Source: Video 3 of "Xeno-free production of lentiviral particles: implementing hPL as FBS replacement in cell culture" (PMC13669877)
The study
The authors wean HEK 293T cells (human embryonic kidney cells expressing SV40 large T antigen) from fetal bovine serum (FBS) to human platelet lysate (hPL), then examine their growth and their use for making lentiviral vectors.

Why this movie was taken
It is one of three timelapses comparing media, and shows the standard medium, DMEM with 10% FBS and no hPL. The other two show 5% hPL alone and 5% hPL with 2.5% FBS. Cells were seeded at equal numbers in 6-well plates and kept at 37 °C and 5% CO2 on an automated microscope. Single panel, high-contrast brightfield, ×4 objective, one field of a well; no fluorescent marker. Stated timing is one image every 30 min for 130 h, but the file has only about 113 distinct frames and no clock, so the time per frame is unsure. Printed scale bar 100 µm.

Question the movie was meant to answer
How do the number, shape and coverage (confluence) of the cells change over time in this medium?

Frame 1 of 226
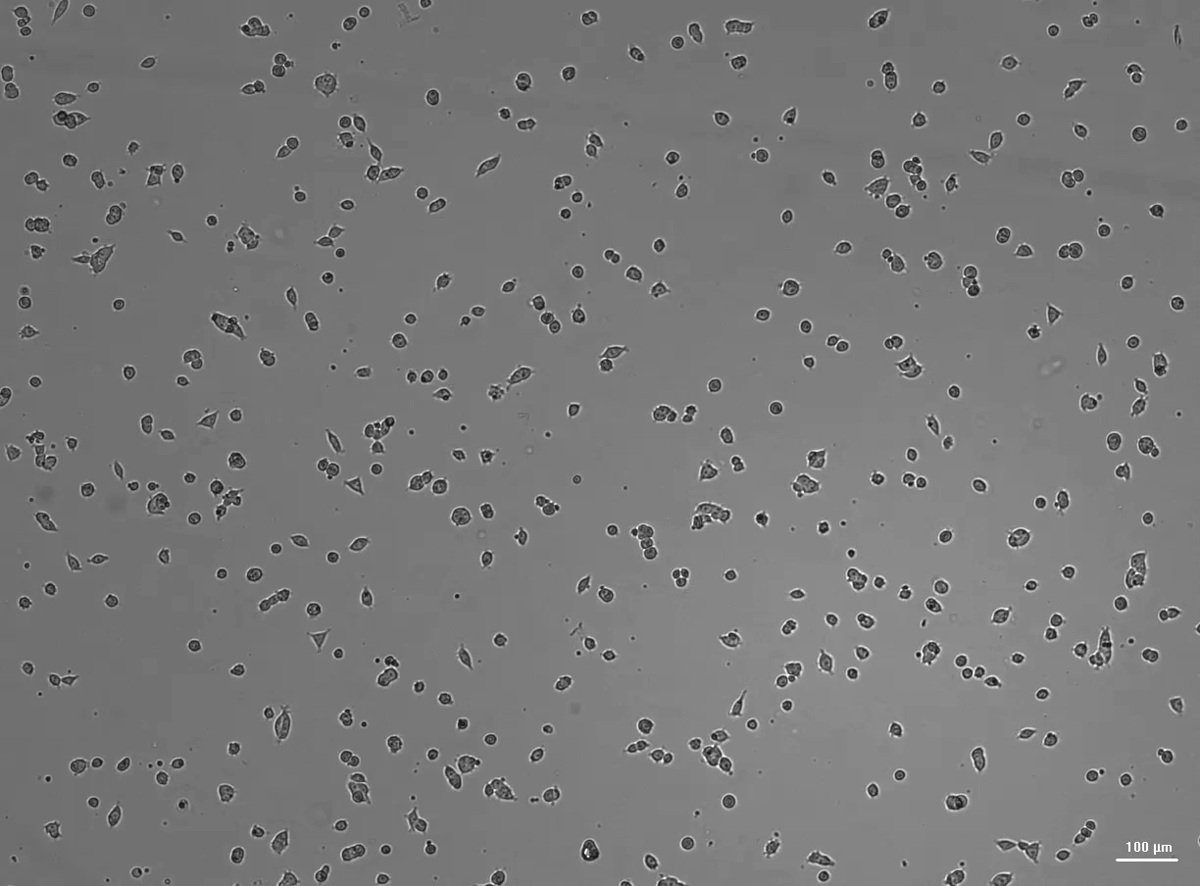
These HEK 293T cells are in the first stage of adherent culture, gaining a hold on the plastic after being detached and reseeded. Fetal serum supplies what they need to do this. Its vitronectin and fibronectin coat the dish and are bound by the cells' integrins, which link to actin and let a rounded cell flatten. Its growth factors, lipids and hormones support growth and division. Large T antigen disables p53 and the Rb family, so these cells enter the cycle with little restraint, but they still depend on nutrients, survival signals and anchorage. This is the standard-medium reference against which platelet lysate, rich in PDGF and other platelet factors, will be judged by cell number, shape and coverage.

A few hundred cells are scattered as singles, pairs and small clumps, leaving most of the plastic bare, well under a tenth covered by eye. Many are still round and refractile, while others have become spindle-shaped or triangular with short pointed processes, so attachment has begun but is uneven. The pairs and clumps could be incompletely dissociated cells, chance neighbours or recent divisions; one frame cannot separate these. The small dark bodies are probably dead cells or fragments left from harvesting.

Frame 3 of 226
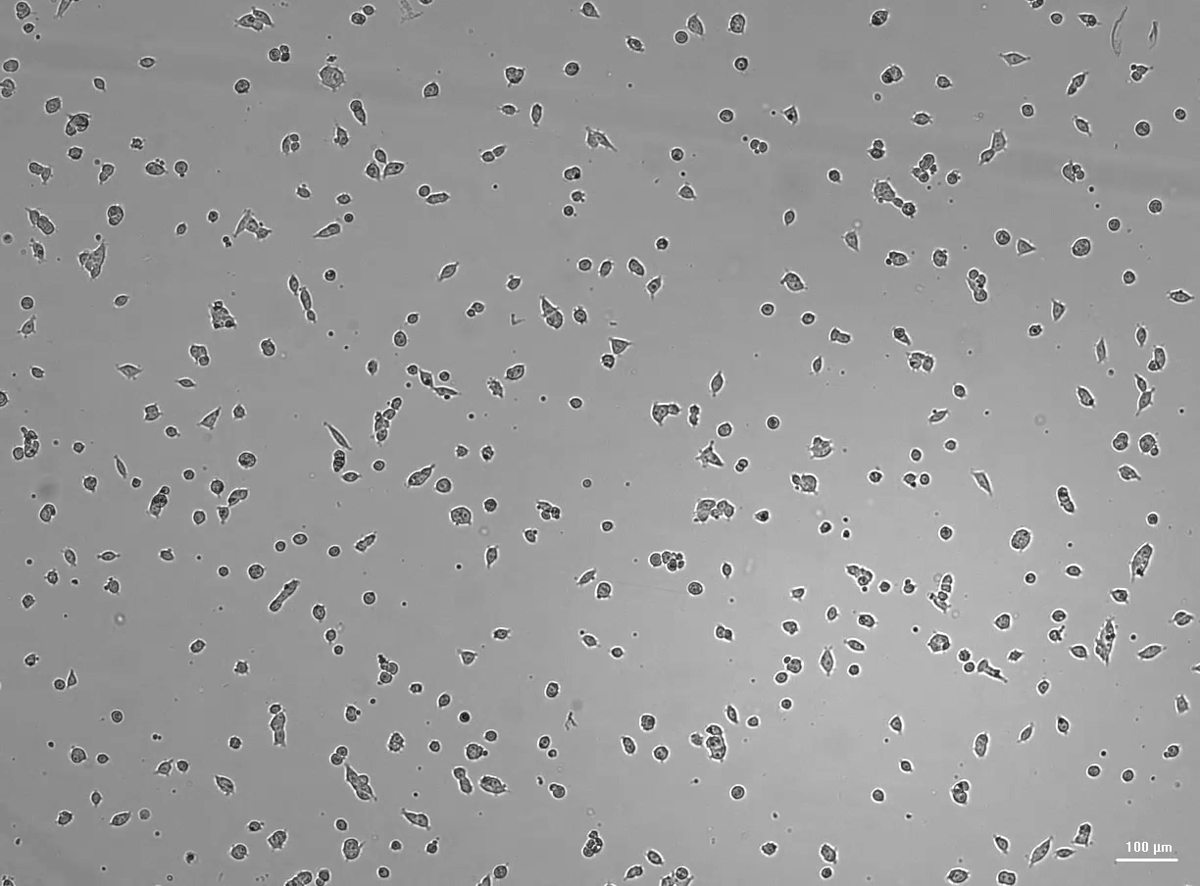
The HEK 293T cells are strengthening their hold on the plastic, and attachment is turning into spreading. Several cells that were oval or compact now have drawn-out or many-pointed outlines. One oval cell has become a slender spindle, another has grown a long tapering process, and some clumps have flattened into broader, angular patches. Underneath, integrins are probably engaging serum adhesion proteins while actin polymerisation pushes out protrusions. The hold is still being tested: a spindle that carried a long process has shortened, so extension is not one-way.

Many cells remain round, so spreading is still uneven. Some round cells and clumps have shifted or cannot be matched between frames, probably because they are weakly anchored and drift, whereas most spread cells stay close to where they were.

Cell number and coverage look about the same, and I cannot identify a division with confidence. This fits a lag after seeding, with cells changing shape before the population visibly grows.

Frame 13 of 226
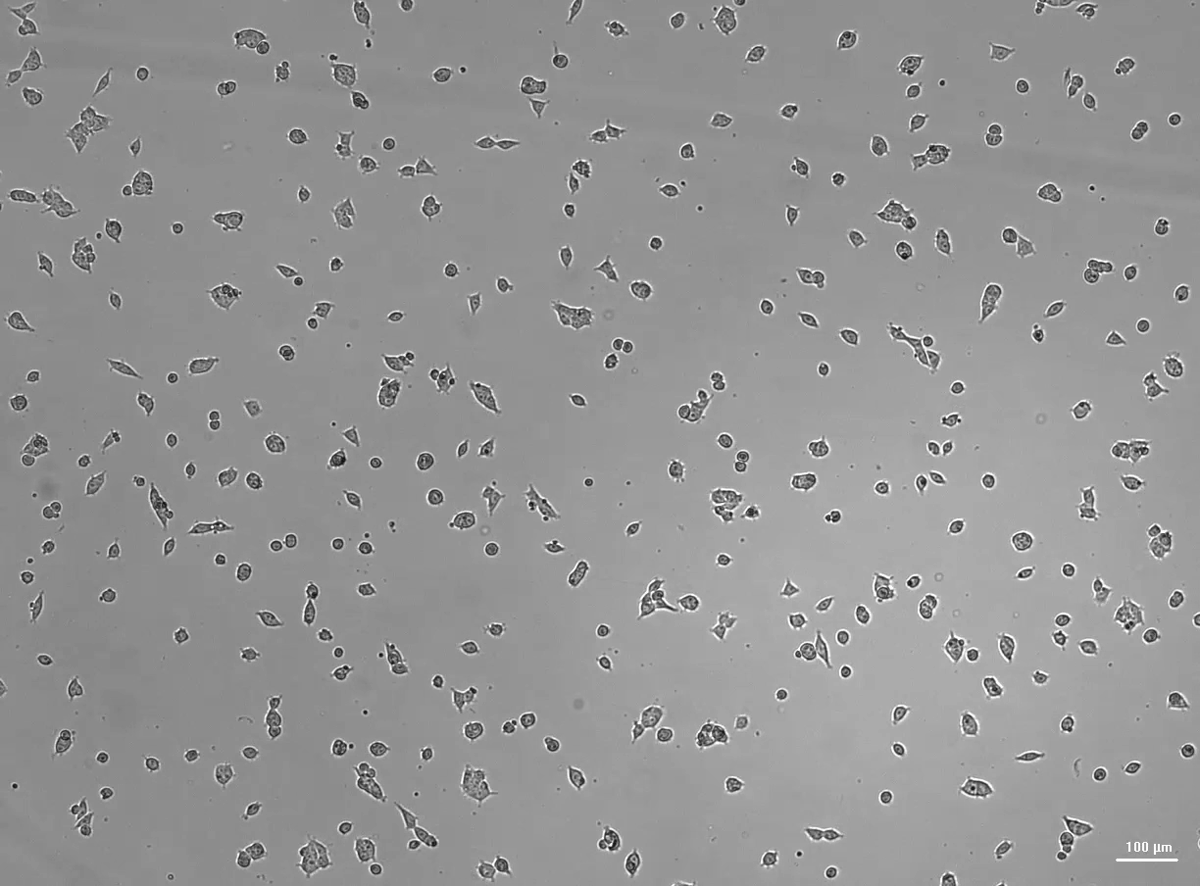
The HEK 293T cells are probing the plastic and one another rather than spreading steadily. One cell that appears to be traceable goes from a short spindle to a compact oval, stretches into a long spindle, turns its axis by about a right angle, then rounds up again. A nearby clump sends out broad arms and later pulls back into a compact mass. Such reversals suggest that actin-driven protrusions form faster than lasting adhesions do, so myosin contraction can retract them.

Some cells are also already dividing. Several lone cells draw in their processes, become smooth spheres, and one image later are two equal, touching bodies. At least four such sequences can be followed, and one sphere first shows a dark bar across its middle, probably chromosomes lined up at metaphase. One pair of sisters soon draws back into a single compact body, so a body that looks single may hold two cells.

Some clumps are now broader and more angular, and separate bodies fall by about a tenth, so touching cells are probably sticking together; in other work HEK 293T cells grow as clusters through N-cadherin (PMC5936767). Coverage stays near 6%, so the lag is in covered area, not in division.

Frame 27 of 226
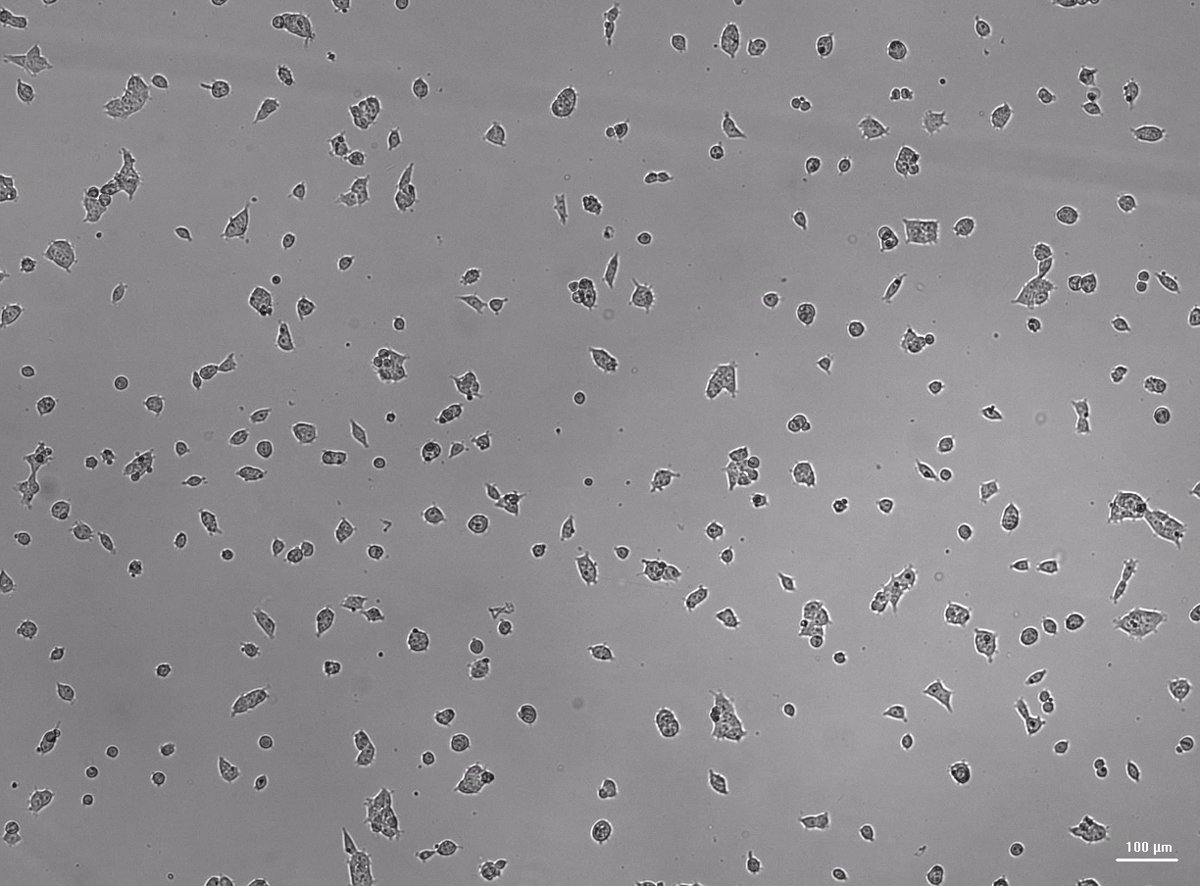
The HEK 293T cells are now gathering into islands, both because migrating cells meet and stay together and because sister cells remain in contact. In one group that can be followed, a round cell and a spindle join, and neighbouring cells then appear to merge with them into a mass that stretches, rounds up and bulges again. Elsewhere a small cell lying beside a large clump is absorbed into it. Separate bodies fall from about 250 to 220 while the typical body grows, which strengthens the earlier suggestion of cell–cell sticking.

N-cadherin contacts would tie the cells' actin together; in other work, HEK 293T cells lacking N-cadherin grow as isolated cells (PMC5936767). Several islands now have angular, spiky edges, suggesting that their outer cells grip the plastic while their inner cells hold each other.

At least six lone cells round up and become equal pairs during this stretch, so fewer bodies does not mean fewer cells. Some pairs spread as two cells, while others pull into one compact body. Coverage is only about 7% and many single cells are still round, so division has begun before it shows as spreading over the plastic.

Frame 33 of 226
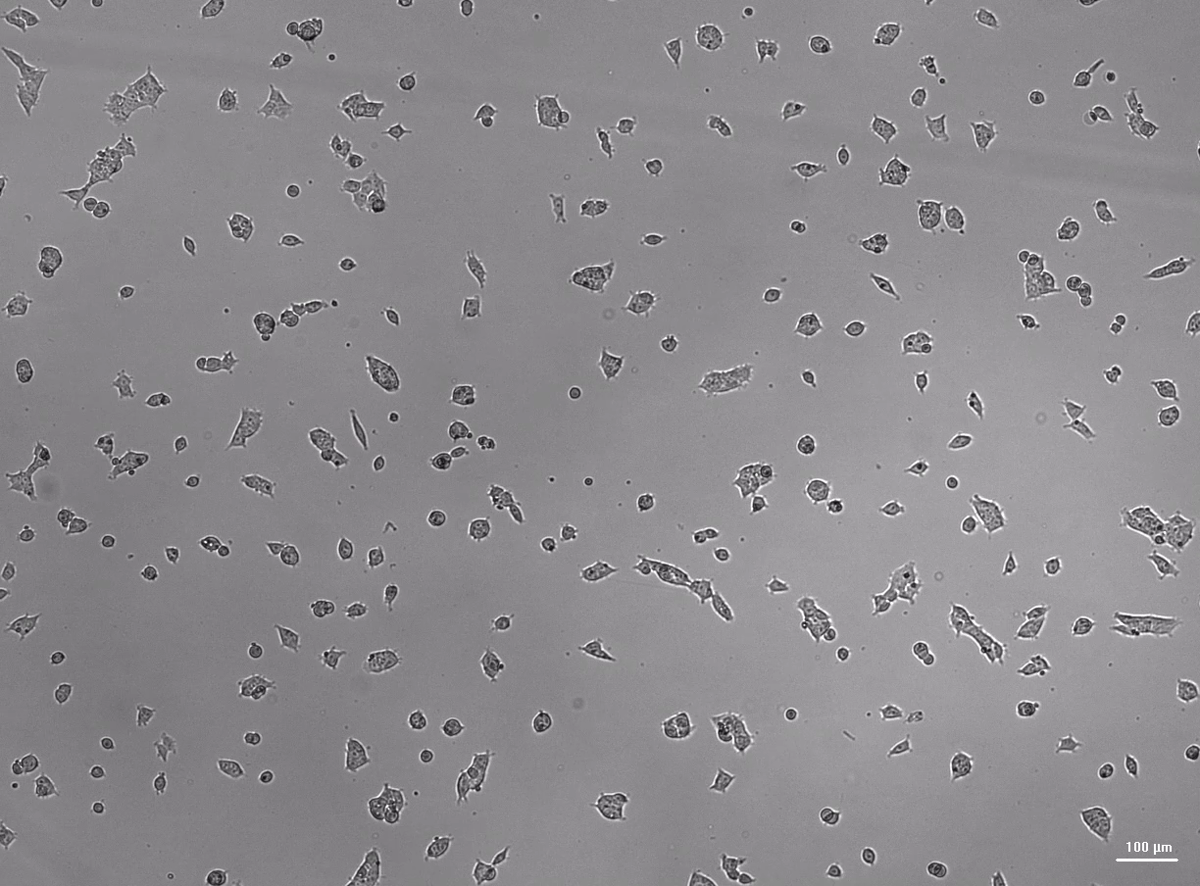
The HEK 293T islands are now joining one another and pulling themselves into chains. Two small islands that began apart touched, fused and stretched into a band with a narrow waist. Elsewhere a clump and the spindle and angular cells next to it lined up into a chain, while an oval cell and what looks like its small angular neighbour became one broader, spiky patch. New cell–cell junctions probably form quickly, then bear tension as the outer cells at each end grip the plastic and pull apart. The waists suggest that a new contact is narrow at first and that island parts keep some independence, so "reshapes as a unit" was too strong.

Contact need not lead to compaction: one bow-tie-shaped pair drew together, then separated into two cells joined at a point. That pair was two cells throughout, so it is not a division. True divisions continue among the single cells: three round up and become equal pairs, two of them after showing a dark central bar like a metaphase plate.

Many single cells remain round, and coverage is still only about 7%, so rearrangement changes the picture more than growth does.

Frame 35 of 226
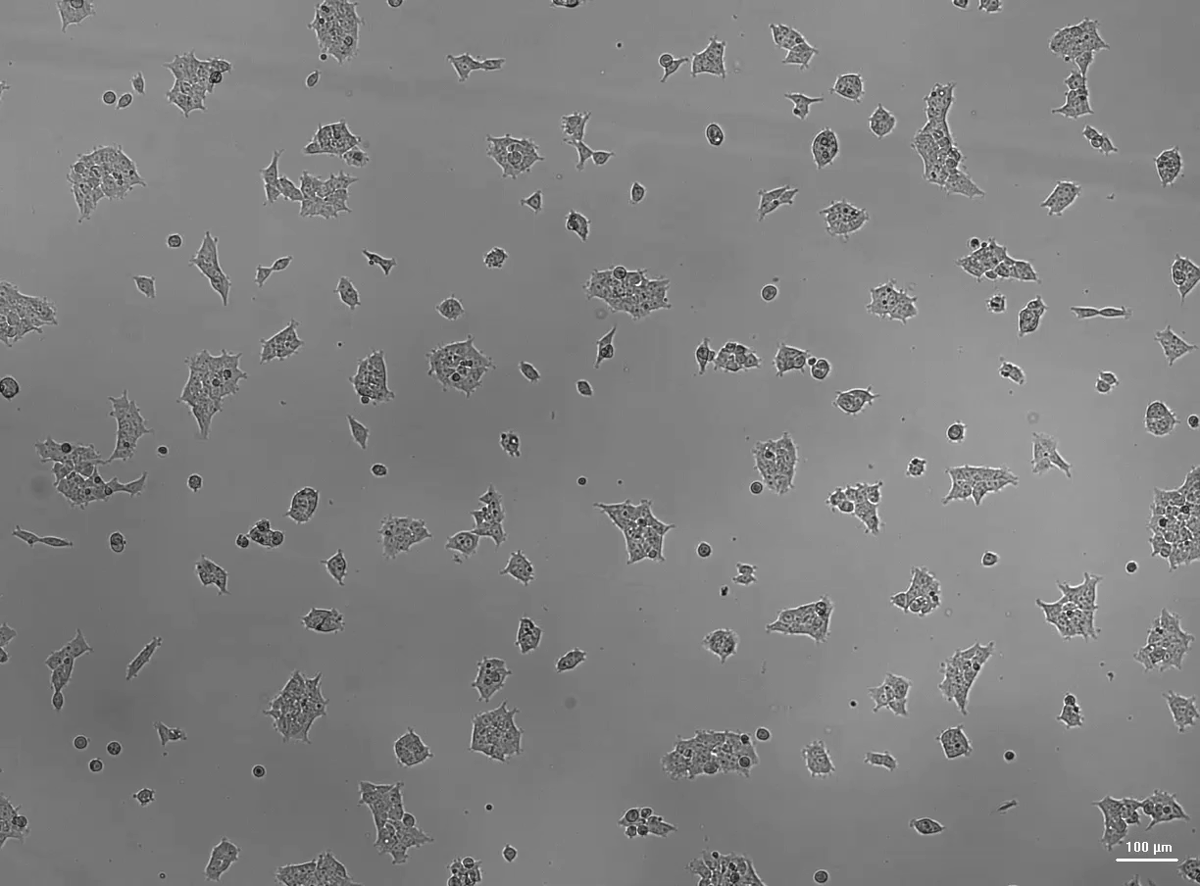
These HEK 293T cells now live mainly in flat, cohesive colonies, and the hours in which they built them were not recorded. Almost no cell or island can be matched to the previous image, yet marks fixed to this well shift by only about 15 µm, and the two companion wells break at the same image. This is therefore the same patch after an interruption, not a denser one. Separate bodies drop by a third, from about 194 to 131, which at the earlier pace of merging would take some 15 to 20 image intervals.

Many islands now hold roughly 5 to 20 thin cells with visible borders and spiky, concave edges. Strong junctions inside and firm adhesions at the corners would produce that shape, with edges under tension between anchor points. Coverage is about 11%, up from 7%. Merging alone would not enlarge the covered area, so flatter cells and division, already seen among single cells, probably contribute.

Rounded cells on or beside several colonies could be mitotic, poorly attached or dying; one image cannot tell. The end of the slow early phase fell within the missing time.

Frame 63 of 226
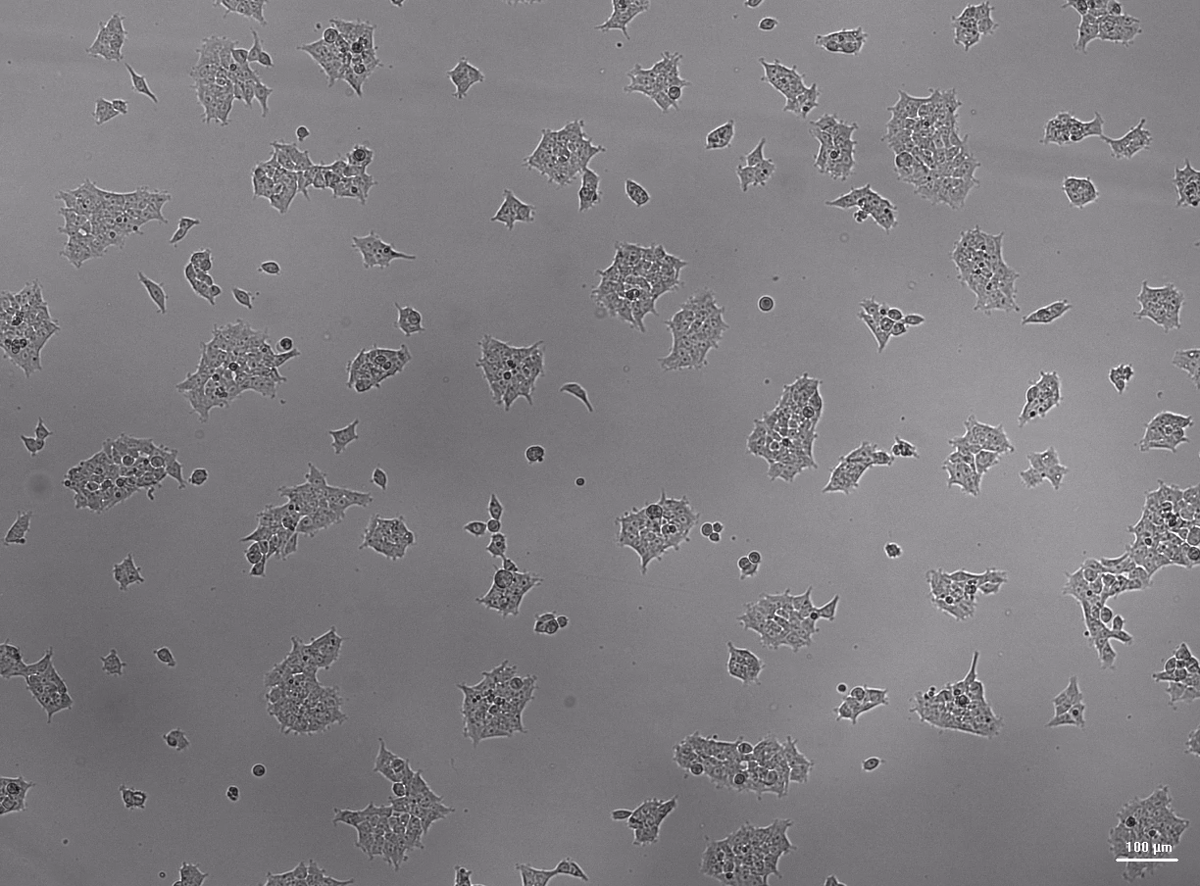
The HEK 293T colonies are now growing by joining and by dividing. Unlike across the break before frame 35, many islands can be followed, and several broaden without any visible merger. Coverage rises from about 11 to 16%, so area is now growing steadily, though cell spreading may also contribute.

One island meets its neighbour at a narrow contact, and the two then settle into a single broad colony, as expected if new junctions widen and contractile edges draw together. Later, another island reaches a large colony through a loose bridge of rounder cells.

Division can be followed directly. One spindle-shaped cell rounds up with a dark bar across its middle, is two equal bodies one image later, and both then flatten and elongate. Another lone round cell becomes two-lobed, then two cells, and the pair joins an adjacent island, so sisters as well as strangers feed the colonies.

Cohesion has limits: one cell leaves an island on a thin tether, loses it, and stays small and alone. Another single cell stays round throughout, so lasting rounding does not mark mitosis; in the divisions seen here the sphere splits within an image or two.

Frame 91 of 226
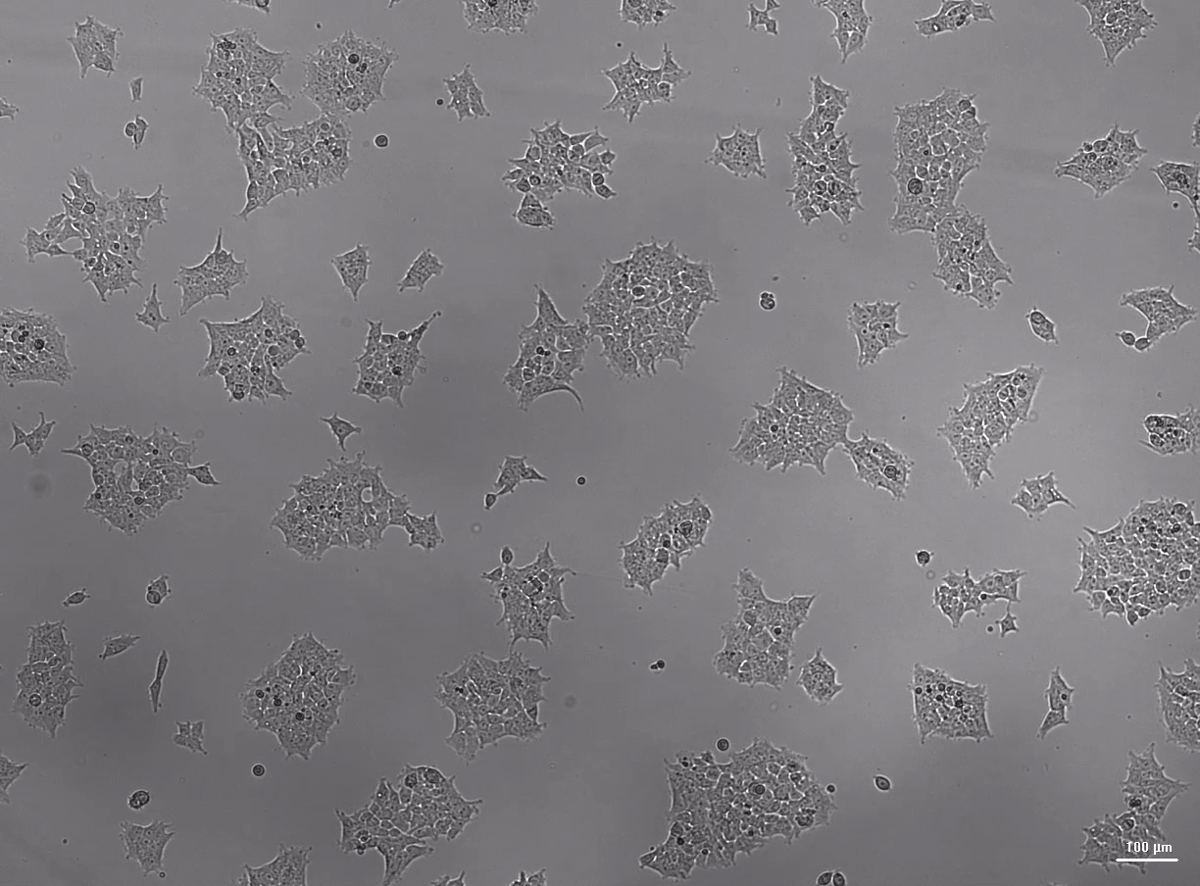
The HEK 293T colonies are now expanding both from within and by fusion. A colony in the lower middle of the field stays separate in the frames available yet broadens clearly, while its cells look no flatter, so division is the likeliest source. Coverage rises from about 16 to 23%.

Fusion follows the earlier pattern, and its aftermath is now visible. Two central colonies meet, lose the notch between them and become one nearly round sheet. The large colony at the right likewise draws in its trailing arm. Junctional cohesion and actomyosin tension along the free edge would favour these compact outlines, although corner adhesions keep the rim spiky. Other colonies are joined only by narrow necks, so remodelling probably lags behind contact.

The small cell that earlier lost its tether rounds up and, one image later, is two equal bodies, so isolation did not stop it dividing. The sisters stretch out together as a thin pair, then pull back into one compact body. Their contact therefore seems stronger than their hold on the plastic, and a compact body on its own may conceal a pair. Other single cells remain round without splitting.

